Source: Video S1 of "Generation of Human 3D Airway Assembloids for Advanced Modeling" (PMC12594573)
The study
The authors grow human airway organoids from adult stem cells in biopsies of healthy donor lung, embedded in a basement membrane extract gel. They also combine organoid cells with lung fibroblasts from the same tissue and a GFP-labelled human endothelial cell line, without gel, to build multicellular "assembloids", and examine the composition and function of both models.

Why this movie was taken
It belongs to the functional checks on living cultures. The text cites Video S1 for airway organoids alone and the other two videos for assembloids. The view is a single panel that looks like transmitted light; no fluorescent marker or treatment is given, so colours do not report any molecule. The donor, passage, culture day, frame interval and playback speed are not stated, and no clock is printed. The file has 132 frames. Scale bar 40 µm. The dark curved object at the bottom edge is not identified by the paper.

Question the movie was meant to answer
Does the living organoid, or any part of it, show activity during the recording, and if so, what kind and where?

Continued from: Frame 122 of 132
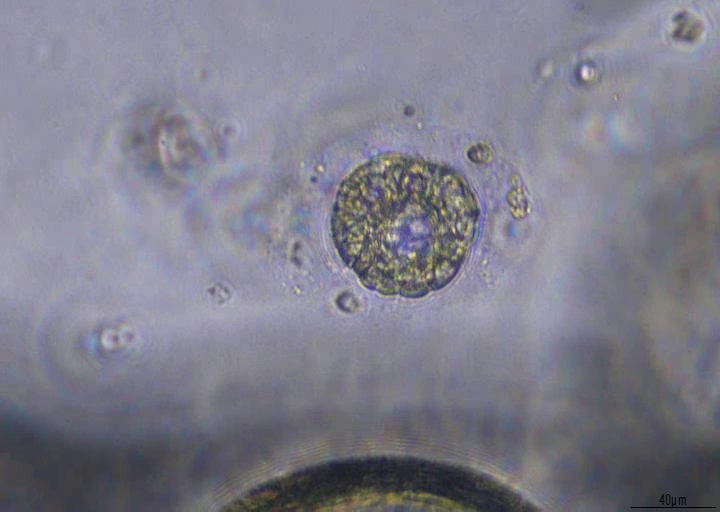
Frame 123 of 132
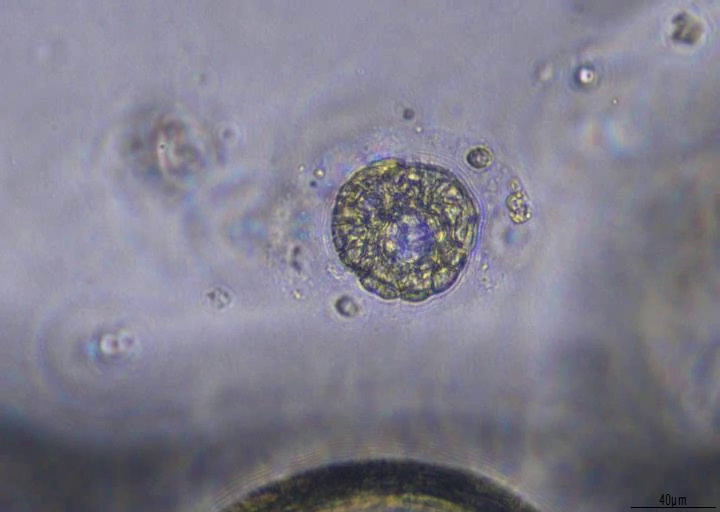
The organoid changes little in this single step, staying near its sixth short profile at about 69 by 69 µm, as it has around earlier end-on views. It and the shed cells shift together by about 2 µm, so this is a shake of the field, not migration. The image is steadier than one frame ago, so much of the new cell detail need not mean that cells have moved or changed shape.

The sharper view confirms the third return: the same cells stood here at frames 34 and 79, about 44 and 89 frames ago. The scalloped cell bases beside the lower shed cell persist, with deep grooves that probably mark borders between neighbouring cells. On the opposite rim, the flattened cell profile now ends at a small step, as it did in those earlier views. The rim that was blurred is intact, so that blur was not cell loss.

The lumen stays compact, about 20-25 µm wide and ringed by wedge cells. Its pattern matches the earlier turns as well as the wall does, so nothing loose seems to be swirling in it; fine ciliary beating remains unresolved.

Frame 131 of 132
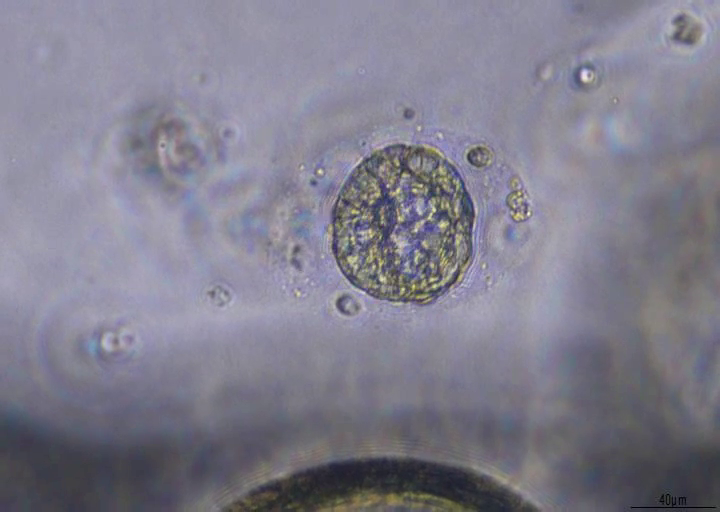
The organoid rolls through its sixth short view and out again, close to completing three turns over the recording at about 44 frames each. Its profile is shortest near frame 126, at about 65 µm, then lengthens fastest between frames 128 and 131 to reach about 76 µm. Its width stays near 68-69 µm and the shed cells hold their places. Short views have recurred every 20-24 frames, and the organoid has sped up after each one; here too most cells in view are replaced at each step. A loose speck beside the rim moves 6-7 µm along it at the same time, so the surroundings are again stirred.

The scallops smooth out by frame 126. The compact lumen then elongates beside a dark seam, and a plump, pale cell profile appears near the upper shed cell, repeating frame 43 two turns earlier. A small step in the rim facing the granular clump at frame 128 also stood there at frame 40, so it is another lasting fold and not the notch of frame 113.

Near-rigid rotation of the whole organoid is therefore the activity shown. Cells that keep even their internal texture over two turns suggest a turn too quick for hours of collective crawling, which would favour cilia on the outer face, but no cilia are seen and the interval is unstated.

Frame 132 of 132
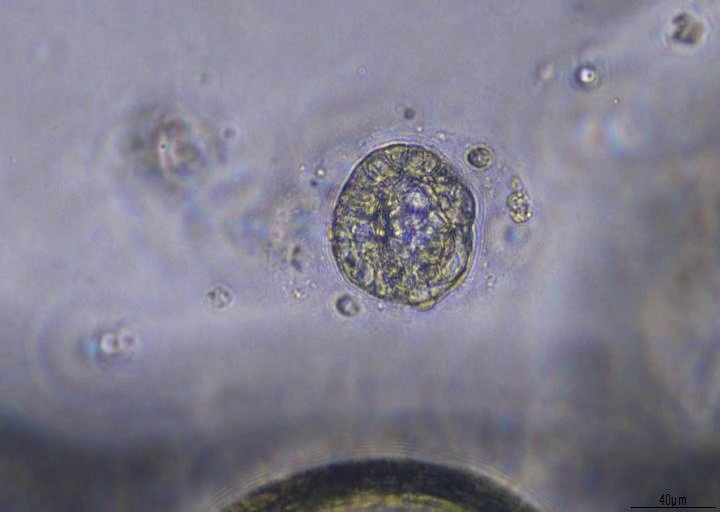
The organoid ends the recording still turning, and another familiar face of its epithelium comes into view. In this single step its long axis stays near 76 µm, or about 78 µm with a small lobe that now protrudes from the lower rim, but most cells in view are replaced. Its width stays near 67-68 µm and the shed cells hold their places. A pale oval cell profile becomes clear on the lower flank facing the granular clump. Near the upper shed cell, wedge cells about 15 µm tall end along a shared inner arc, probably their apical border.

The same lobe, oval cell and wedge row stood here at frames 44 and 87, two turns and one turn ago, so the epithelium has rotated almost rigidly throughout.

The dark seam persists beside the mottled lumen. Whole-organoid turning is therefore the activity shown. Its motor is not: outward-facing cilia and collective crawling on matrix both remain possible, and ciliary beating is unresolved.

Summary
Airway stem cells have built a cohesive epithelium about 78 by 68 µm in its long view, with wedge-shaped cells around a probable small lumen. Cells in such organoids usually anchor their basal side to the matrix and face their apical side inward; that polarity is inferred here.

The whole organoid rotates almost in place throughout, about one axis lying near the image plane and passing close to the persistent rim bulge. Its length along that axis stays near 69 µm, while the profile across it shortens to about 65 µm near frames 16, 38, 61, 81, 105 and 126, then lengthens again. The same cells return in the same order every 43-45 frames, giving three turns. Turning is uneven: it is fast while the profile lengthens and slow while it shortens, twice per turn. Size does not grow: the largest and smallest profiles stay within about 1% from turn to turn.

The cells keep their neighbours, probably through junctions, and even their internal texture is restored after one and two turns. Larger shed bodies stay put, while loose specks beside the rim are carried several micrometres. Real time cannot be assigned.

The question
Yes: the living organoid is active, and the activity is near-rigid rotation of the entire epithelium. The movie answers this part clearly. Frames 46-54 repeat frames 1-9, the notch of frame 25 returns at 69 and 113, and frame 132 repeats 87 and 44. Static neighbours exclude drift, and the return of the same cells in place excludes repeated contraction or cell mixing as the cause.

Luminal texture returns as faithfully as the wall, so loose contents or mucus swirling inside are not supported. Ciliary beating itself is too fine to see, and is neither shown nor excluded.

The motor is not identified. Cilia beating only inside a closed lumen should not drive sustained rotation. Outward-facing cilia could, and some dense airway organoids carry them [PMC8647008]; collective crawling on matrix could too. Restored texture inside the cells argues that a turn is quick, perhaps seconds to minutes, which would favour cilia, but the unstated frame interval prevents a speed test.

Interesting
1. Sustained turning with little translation needs a coordinated drive. I am confident of the rotation, but not its motor. Record with known intervals, then compare Arp2/3 or integrin inhibition with ciliary dynein inhibition. Staining acetylated tubulin, integrin β4 and ZO-1 would show which surface faces out.

2. The organoid speeds up and slows down twice per turn, tied to its orientation. Its elongated body may meet more resistance from a tight pocket in some positions, which is a guess. I am confident of the unevenness. The lumen is probably elongated and offset along the axis, with a thinner wall toward the granular clump. Light-sheet imaging of a membrane dye would measure shape, lumen and speed together; KRT5, MUC5AC and FOXJ1 would show whether cell types differ around the wall.

3. Shed bodies stay put beside a turning surface while loose specks shift, fastest when the organoid turns fast, so it may sit in a fluid or soft pocket. Confidence is high for the bodies, moderate for the specks, low for the pocket. Fluorescent laminin and beads in the gel and pocket would separate matrix drag and traction from flow driven by cilia.

